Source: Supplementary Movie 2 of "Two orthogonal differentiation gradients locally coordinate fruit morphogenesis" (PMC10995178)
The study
The authors image the Arabidopsis thaliana gynoecium (female flower organ: two carpels with valves, joined by the repla and topped by style and stigma) at cellular resolution, and use mutants and a chemical treatment to study how its growth and cell differentiation are coordinated.

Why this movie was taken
It is part of the basic description of wild-type growth. Dissected buds were imaged by confocal every 24 h, and surface cells on one side were segmented and lineage-tracked in MorphoGraphX. Both panels show the organ as computed heat maps, not raw fluorescence. Left: area expansion, the percentage increase in cell area between time points (blue 0 to dark red 100%). Right: number of cell divisions (blue 0, white 2, red 4). Printed clock: 25.6 to 264.0 h; its zero is not stated. Frames between the daily images are probably interpolated. The scale bar is 200 µm and its drawn length changes with zoom. The paper's related figure joins two overlapping time-lapses; the movie may too.

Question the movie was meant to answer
How are cell growth and cell division distributed over the gynoecium surface, and do they change over time?

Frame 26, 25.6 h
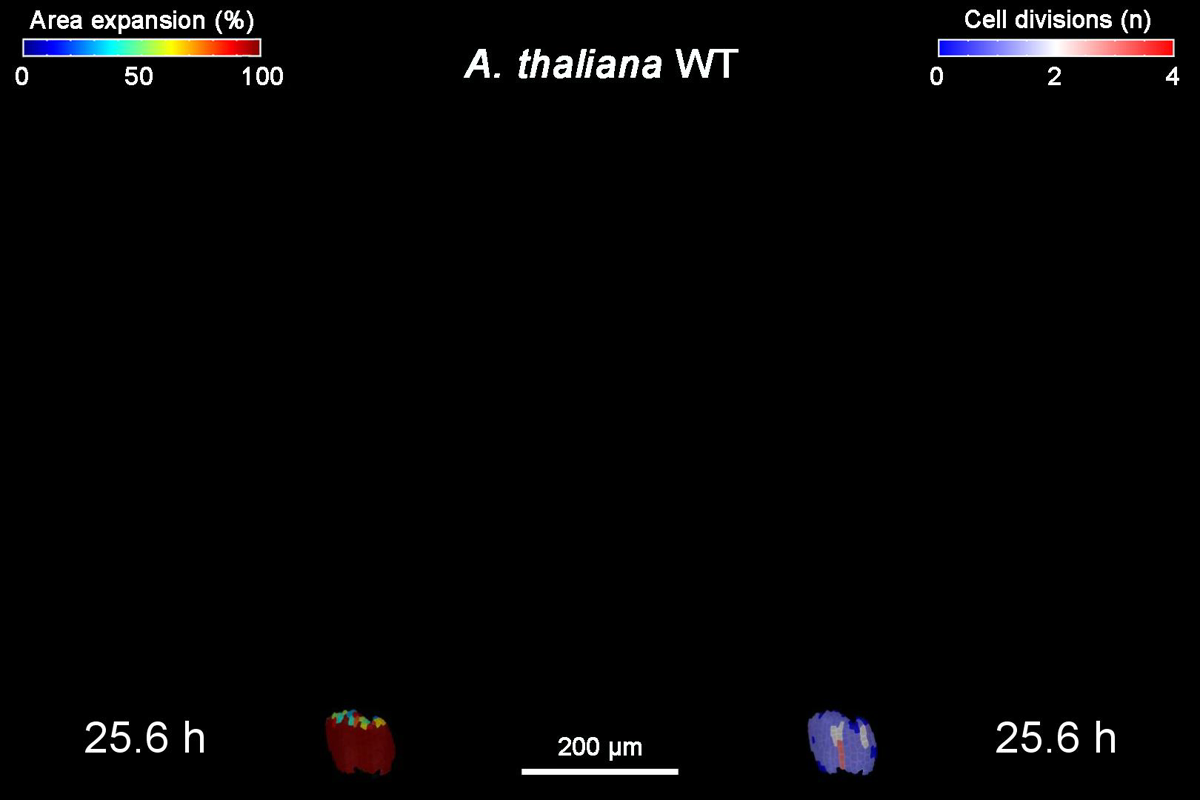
The Arabidopsis gynoecium arises at the flower's centre as two fused carpels growing up as an open tube. The flanks become the valves that enclose the ovules, the repla form the seams between them, and the apex closes into style and stigma. Its cells are glued together by shared walls and cannot migrate, so shape depends on how much and in which direction each wall yields to turgor, while division partitions the enlarging tissue. In other work, auxin and cytokinin, with regional transcription factors, pattern these domains. By following surface cells and their descendants, this experiment asks where growth and division occur, and whether the two stay coupled as tissues differentiate.

The organ is now a young primordium, only about 80–90 µm across and roughly as tall, growing fast almost everywhere. Most cells sit at the top of the expansion scale, so they at least double in area per interval; real differences above 100% would be hidden. Cells at the apical rim grow less, roughly 30–70%, perhaps an early sign of a distinct distal identity. Most cells divide about once, with a few patches reaching two or more. Doubling with about one division would keep cell size roughly constant, as expected of proliferating, largely undifferentiated tissue.

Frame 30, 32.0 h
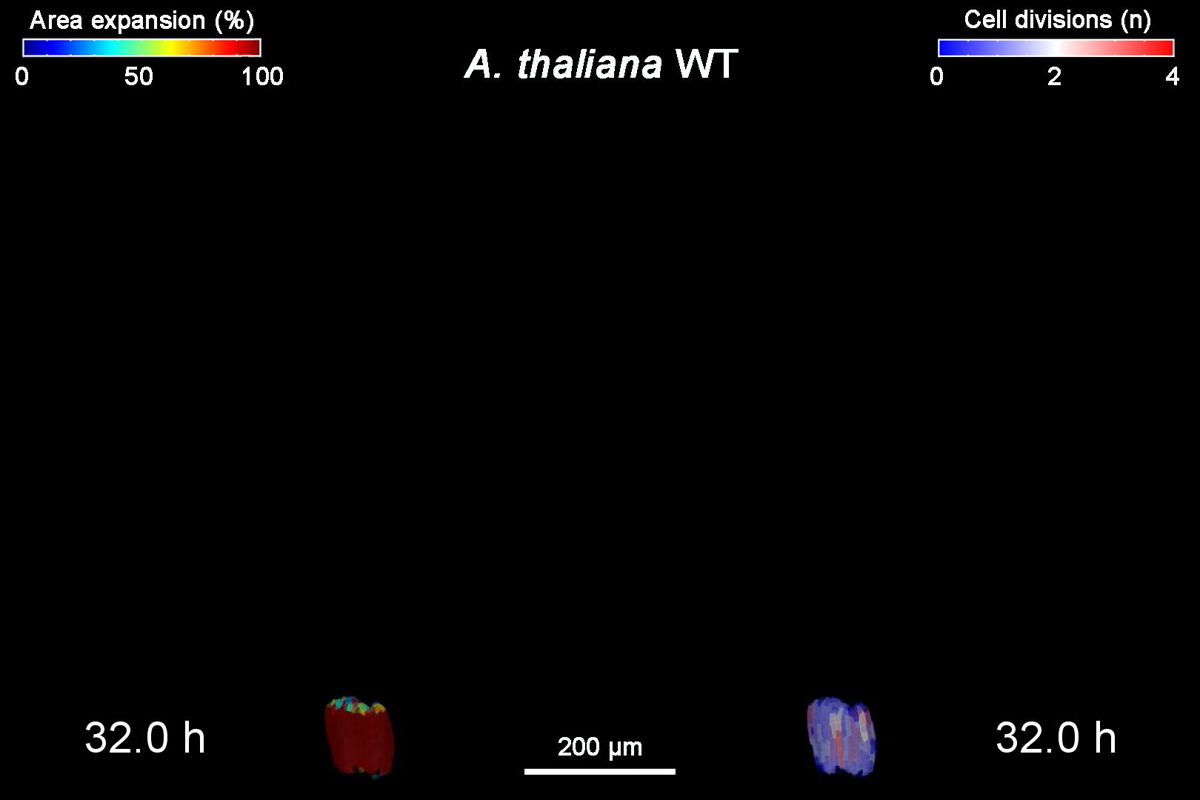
The young gynoecium is growing mainly in length: over about 6 h it goes from roughly 83 to 107 µm tall, while its width barely changes from about 90 µm. Since its cells cannot slide past one another, their walls must be yielding more along the base-to-apex axis than around the tube. Transverse cellulose, guided by cortical microtubules, probably restrains the girth, as in other elongating plant organs, though neither is imaged here.

Nearly all cells below the rim stay at the top of the expansion scale, so elongation is spread along the flank instead of driven by a narrow growth zone. The rim still lags, which supports a distinct distal behaviour. More patches now reach two or more divisions, drawn out lengthwise, as expected if descendants are carried apart by axial growth. Division therefore still accompanies fast expansion, but unevenly between neighbours. Because frames are probably interpolated between daily images, the smooth rise gives no finer timing.

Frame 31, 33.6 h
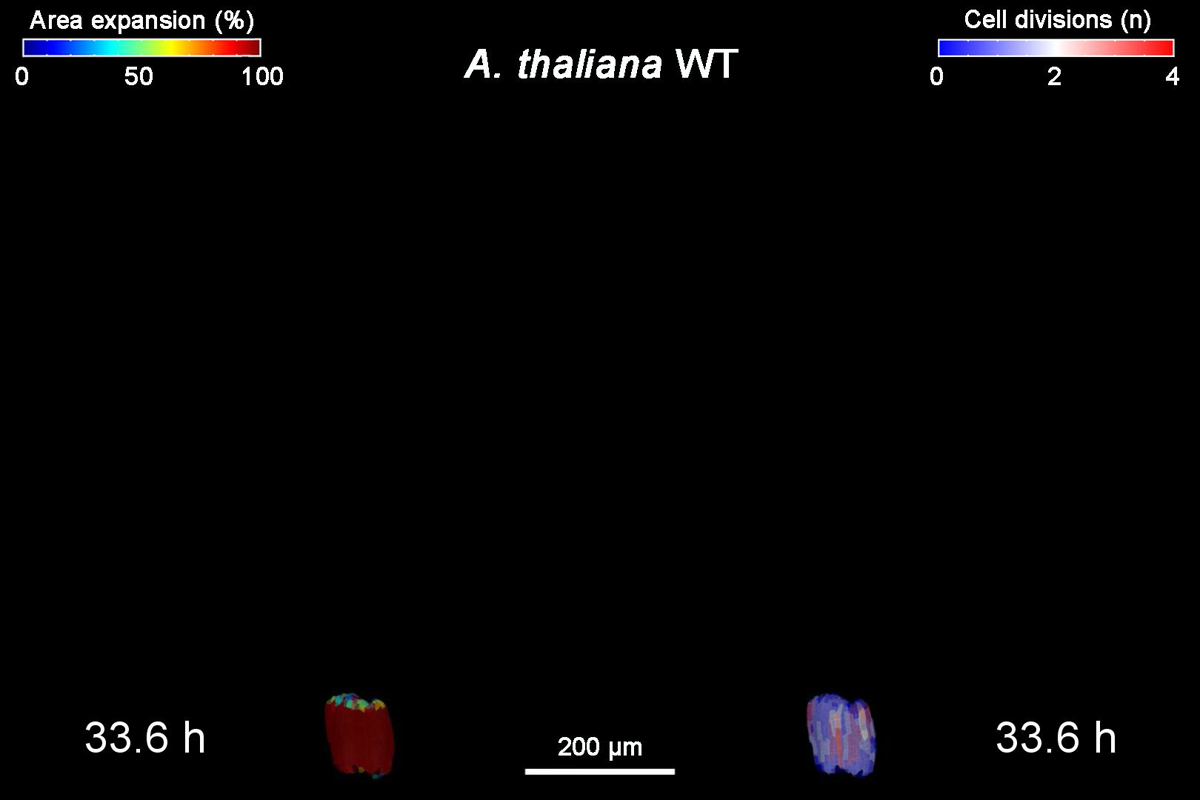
The gynoecium continues the same axial growth with no new behaviour: it gains perhaps 5 µm in length (to about 110 µm) in 1.6 h, while its girth stays near 90 µm. This small step is probably interpolated, so it shows no change in growth rate.

The division pattern does add something about coupling. At the apical rim, many cells have divided little or not at all, matching their weaker expansion, so the distal cells seem to be slowing both processes together. Along the flank, expansion is at the top of the scale nearly everywhere, yet lengthwise strips with about two to three divisions lie beside cells with about one. Either the strips grow well beyond the 100% cap, or their cells are being cut into smaller ones than their neighbours. The strips could foreshadow a valve or replum domain, but no identity marker is shown, so that remains a guess.

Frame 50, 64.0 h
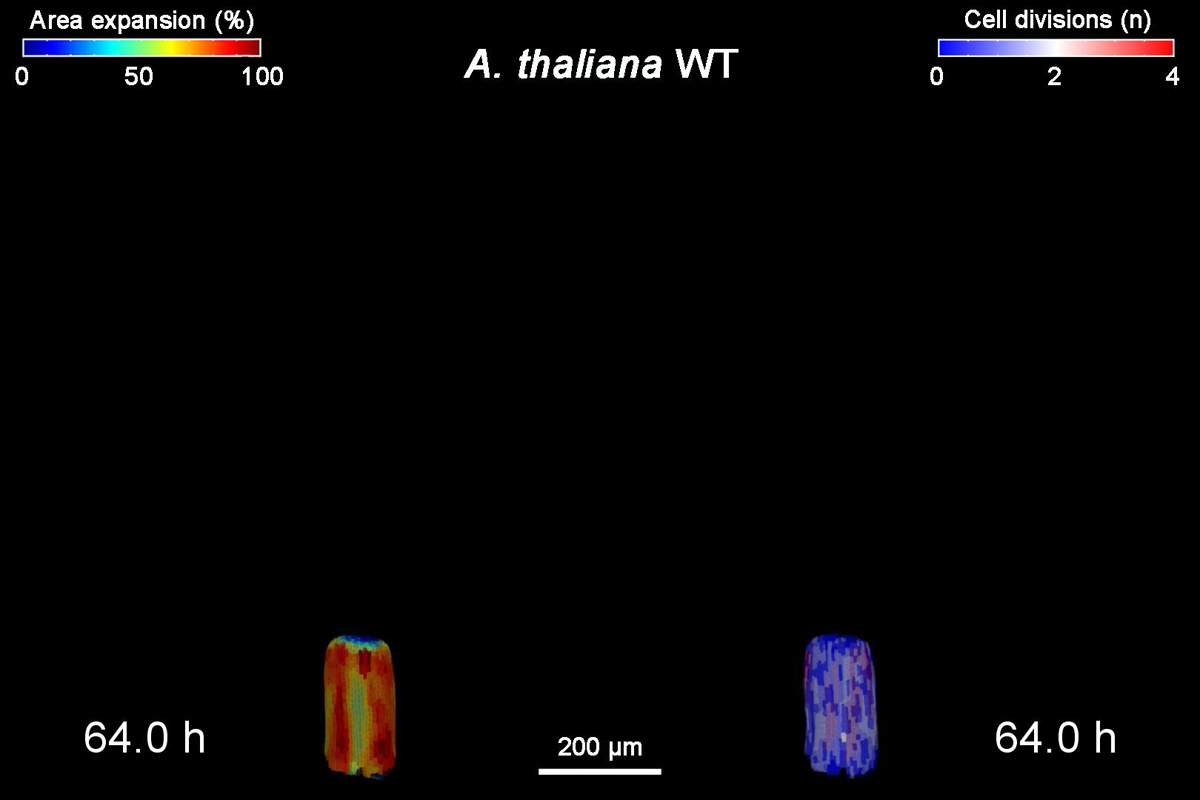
The gynoecium leaves near-uniform fast growth and becomes regionalised. It still elongates, from about 110 to 230 µm, and widens modestly from about 90 to 115 µm, but relative elongation slows after about 50 h. Up to then the flank stays at the top of the expansion scale, with many cells at two to three divisions. Its outline enlarges roughly 2.5-fold over the first 24 h, so at least some cells probably exceeded the 100% cap.

Expansion then falls to about 50–60% in a central lengthwise stripe, while bands on either side keep about 80–100% and the rim drops toward zero. Divisions fall to about one or none in most cells, so proliferation and expansion decline together, though not cell for cell. The gradual fade is probably interpolation between daily maps.

The stripe suggests differentiation starting across the mediolateral axis, in either a replum or the middle of a valve; no marker distinguishes these. The earlier high-division strips do not persist, weakening my guess that they foreshadowed a domain.

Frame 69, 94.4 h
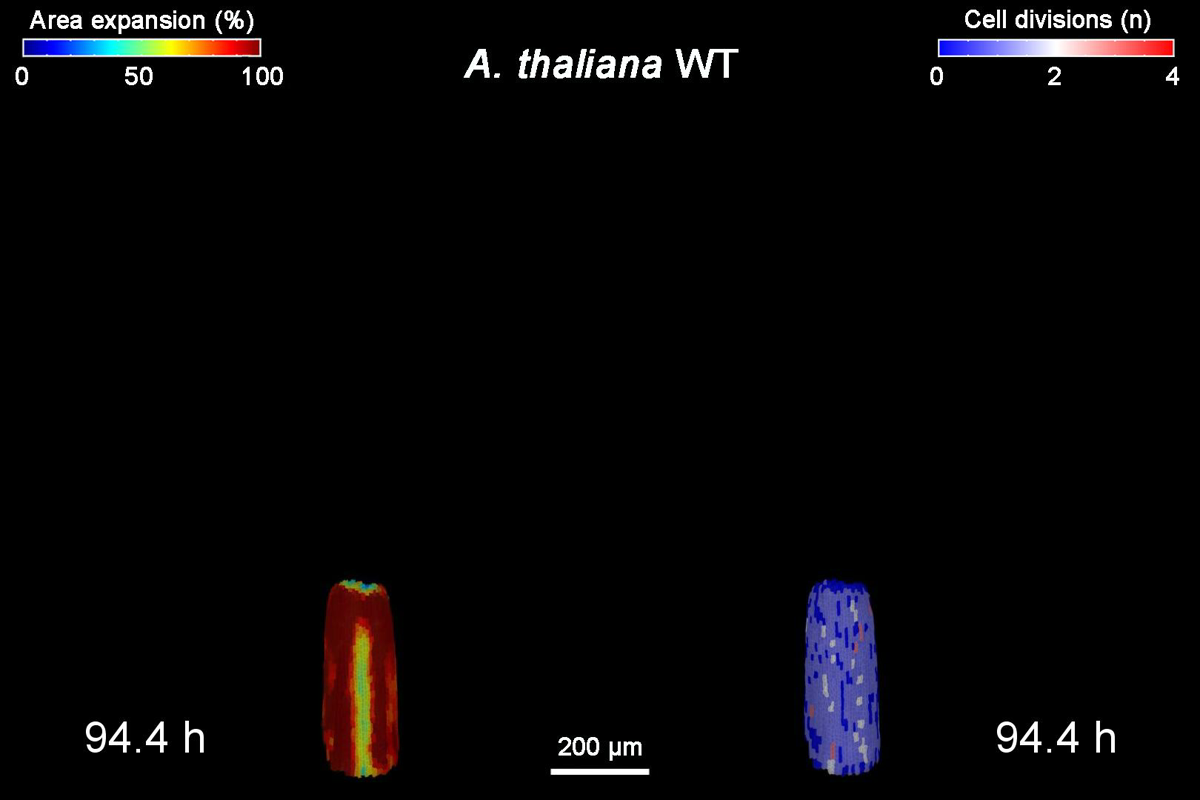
The gynoecium's flanks return to the top of the expansion scale, yet the organ keeps slowing its elongation. From 64.0 to 94.4 h it lengthens from about 235 to 400 µm, roughly 55% per 24 h against about 85% before, and widens from about 115 to 150 µm. The paper's companion growth-direction maps of the same gynoecium explain the difference: lengthwise growth stays near 50%, while sideways growth roughly doubles to about 30%, reaching about 45% in bands beside the stripe. Flank walls are therefore yielding more around the girth, although growth is still mainly axial. Most cells again divide about once, with scattered cells at two or more.

The central stripe persists at about 55–65% expansion and sharpens into a narrow band that stops below the apex; the companion maps show it hardly widening at all. Many of its cells also divide about once, so on average they should become slightly smaller, while neighbours that double maintain their size or enlarge. A narrow, slow band ending below the future style probably marks a replum, though a valve midline remains possible without a marker.

Rim cells recover to roughly 30–60% expansion with almost no division. They must therefore be enlarging, an early local uncoupling that may reflect distal differentiation.

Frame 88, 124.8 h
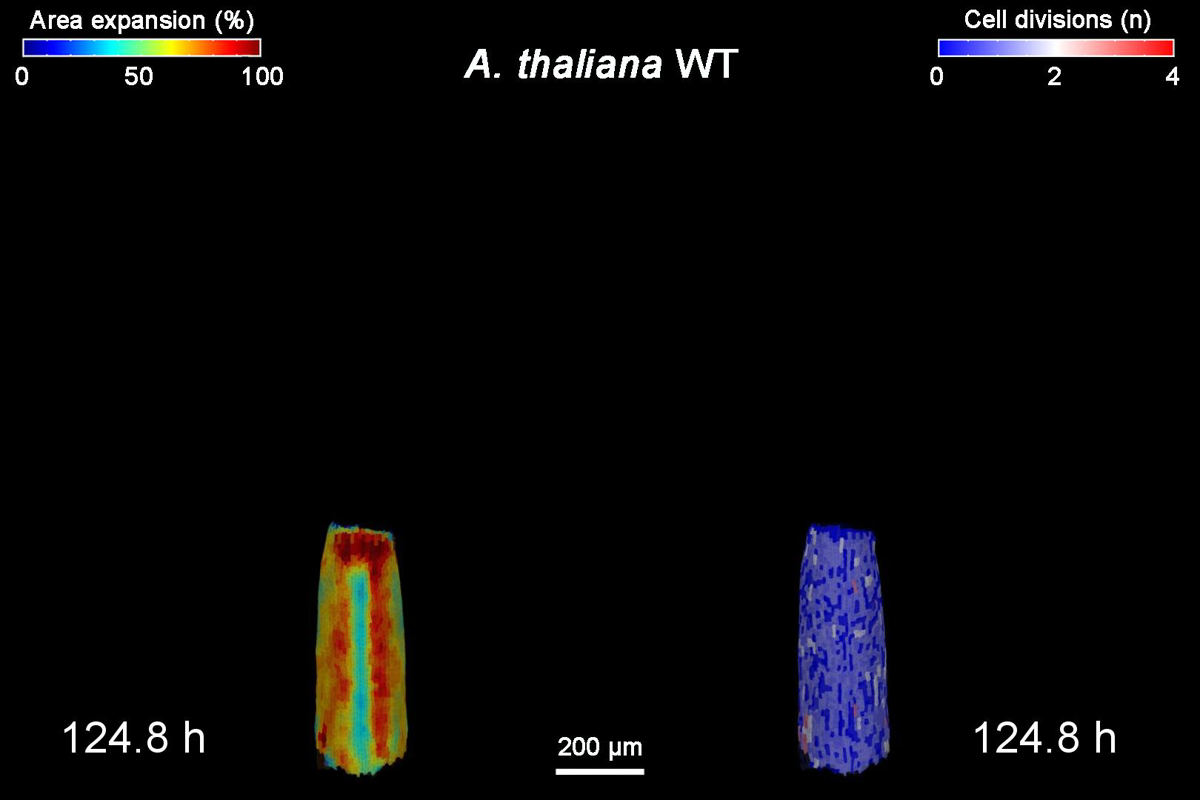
The gynoecium slows again, mainly along its axis, so it now widens almost as strongly as it lengthens. From 94.4 to 124.8 h it grows from about 400 to 575 µm long and from 150 to 205 µm across, roughly 31% and 27% per 24 h. In the companion growth-direction maps, lengthwise growth drops from about 50% to about 32%, while sideways growth does not rise (about 28% to 23%). The rounder growth therefore comes from weaker axial yielding, not from looser walls around the girth.

Outer flank tissue falls to about 55–70% expansion, with faster bands of about 75–85% beside the central stripe, while the stripe itself drops to about 40%. Cells between its upper end and the slow rim stay near the cap, giving a fast subapical zone, perhaps the future style. The apex widens less, so the organ tapers.

Undivided cells now intermingle with cells dividing once, without an obvious division stripe to match the expansion stripe. Proliferation is therefore declining patchily, and growth is regionalised more sharply than division. The narrow slow stripe between faster bands supports the replum reading, though identity remains unmarked.

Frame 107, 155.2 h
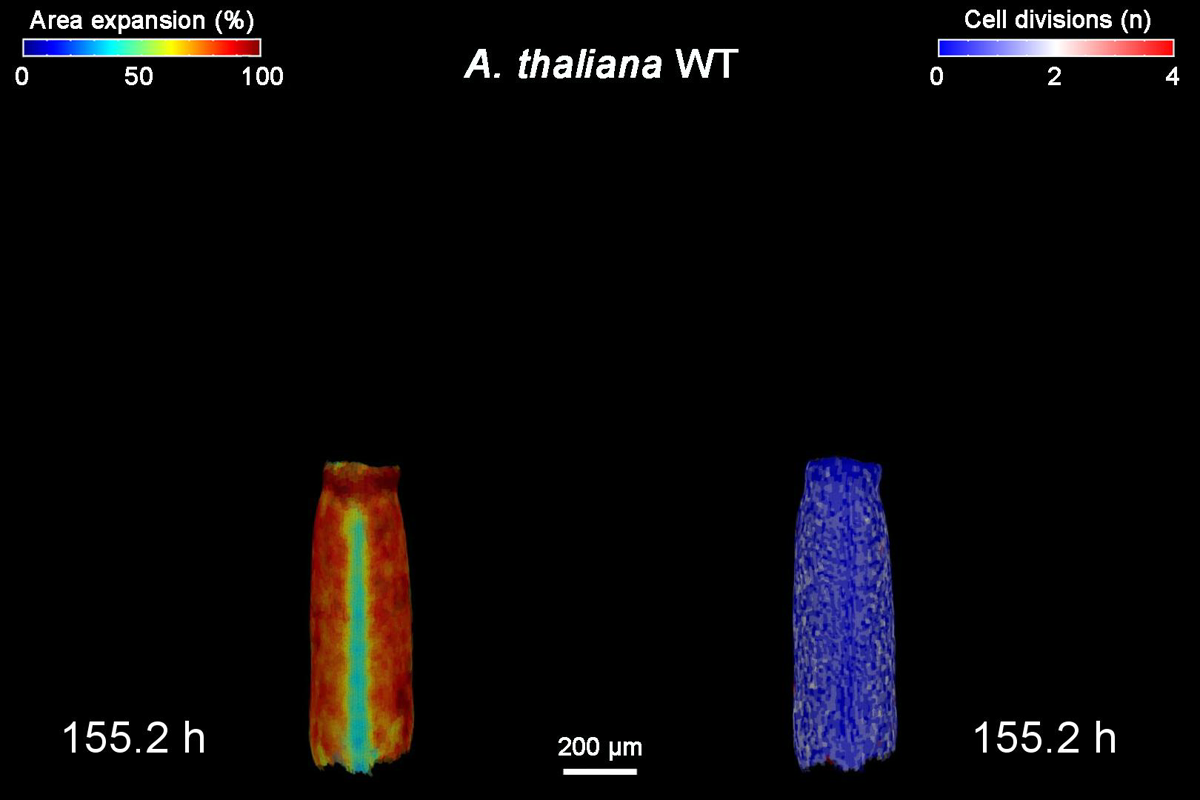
The gynoecium speeds up again, so the slowdown around 124.8 h was another dip and not the start of decline. It grows from about 575 to 860 µm long and from 210 to 280 µm wide, and its flanks return to about 85–95% expansion by roughly 140 h.

The central stripe stays near 40%. The organ lengthens by roughly 37% per 24 h, and attached tissues must lengthen together, so the stripe is probably growing almost only in length while its neighbours also widen. That fits a narrow replum between broadening valves, with wall yielding controlled by tissue, though identity is still unmarked.

Distally, rim expansion rises to about 70–90% with almost no division, strengthening the case for expansion-led differentiation. A slight neck now sets the apex off from the broader body, probably the future style above the valve shoulders. Elsewhere cells divide zero to one time, with occasional twos laterally, so in fast flanks average cell size is probably beginning to rise.

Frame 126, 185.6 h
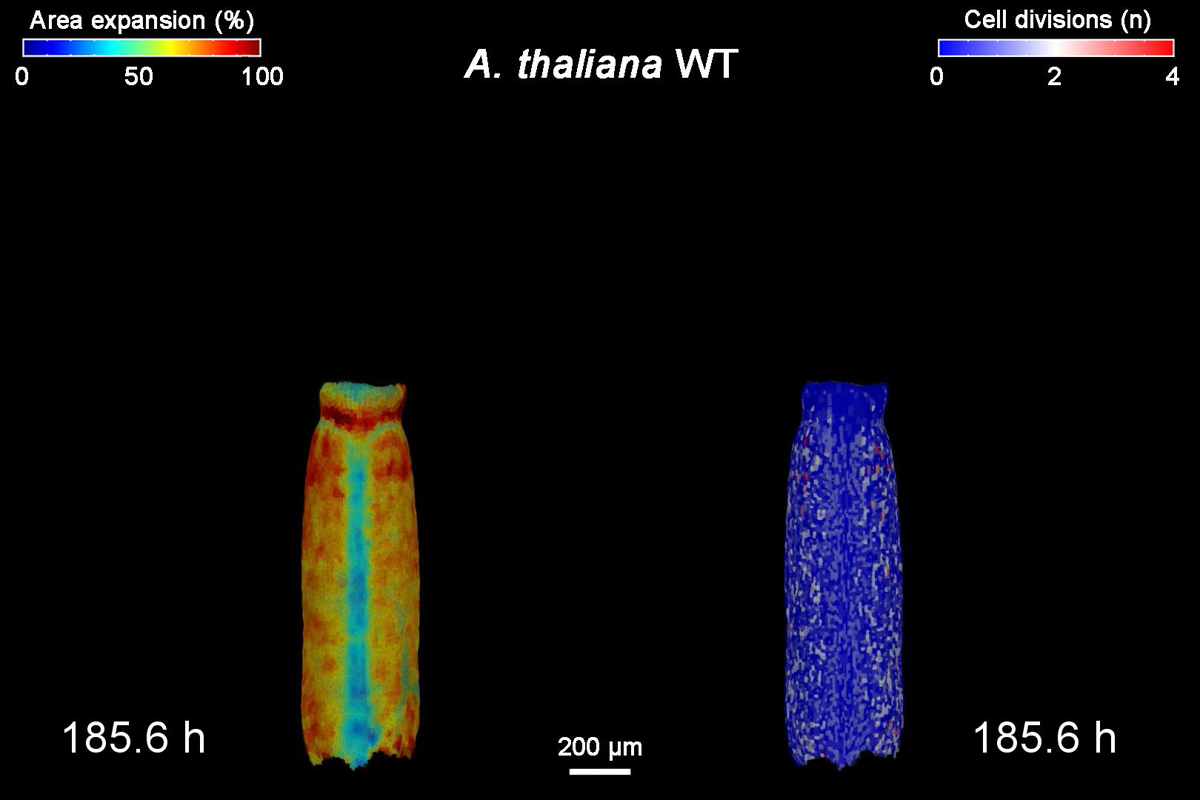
The gynoecium is dividing into distinct growth territories while still enlarging fast, from about 855 to 1,270 µm long and 280 to 385 µm wide. Flanking tissue falls to about 65–75% expansion, staying faster at the upper shoulders, while the central stripe drops to roughly 35–40%. Because organ length rises by about 37% per 24 h, the stripe's cells again need almost no widening. The stripe also opens at its top into slow lines that arch over both shoulders, which fits the upper borders of two valves and supports the replum reading.

Distally, the rim slows to about 45–60%, leaving a narrow ring near the cap at the neck. This separates a probable style from the flaring, future stigma. Almost no cells divide there except a few small isolated ones, so most must be enlarging. In other work the style forms stomata before the valves do (PMC10593234), which could account for these exceptions.

Between a third and a half of the body surface still divides about once, but cells with two or more divisions are scattered only through the flanks, among undivided neighbours. Such isolated proliferation resembles stomatal lineages among pavement cells, but no lineage marker confirms that. The valves probably now mix cells that mainly expand with cells that still divide.

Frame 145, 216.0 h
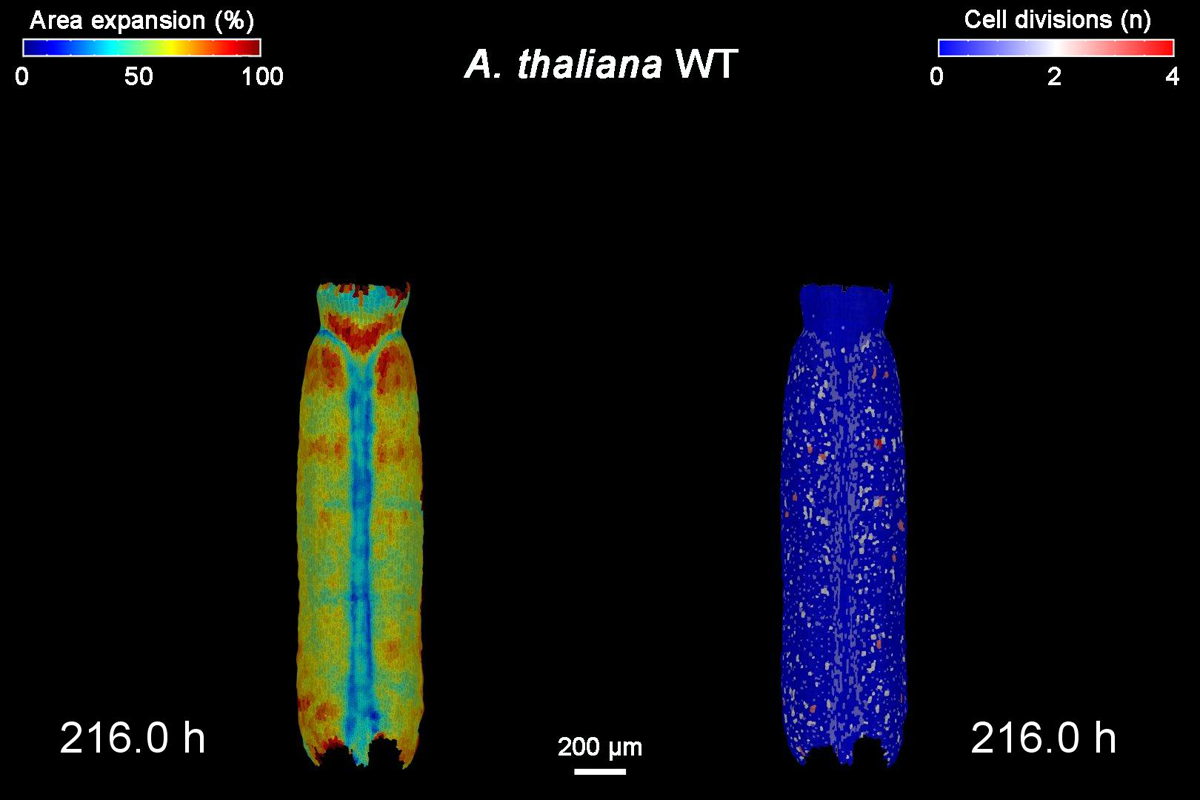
The gynoecium's valves now stand out as bounded territories. The slow central stripe, at about 25–40% expansion, continues into sharper slow lines that curve over both valve shoulders, while a fast V of probable style tissue wedges between them. A valve midline would hardly fork like this, so the replum reading is much stronger. The slowest lines, along the stripe's edges, probably include the valve margins, where the fruit later splits open.

Proliferation separates by tissue too. Two files along those edges stay active, with roughly 40–50% of their surface still dividing, while the core between them falls to about 15–25%. With so little expansion the daughters must be getting smaller, as expected of narrow margin cells. About four fifths of the surface no longer divides, and most valve cells still expand about 55–75%, so they enlarge. Valve division also fades sideways, from about 20–30% of the surface near the stripe to about 12–18% at the outer flank, so cells farthest from the replum seem to leave the cycle first. Small isolated cells divide one to three times; early stomatal-lineage cells appear on valves before flower opening in other work (PMC10593234), which favours that reading, though they remain unmarked.

The organ keeps its pace in length, from about 1,270 to 1,880 µm, but widens less, from 385 to 490 µm. Patchy near-cap expansion at the rim could be stigmatic papillae emerging, but ragged segmentation makes this uncertain.

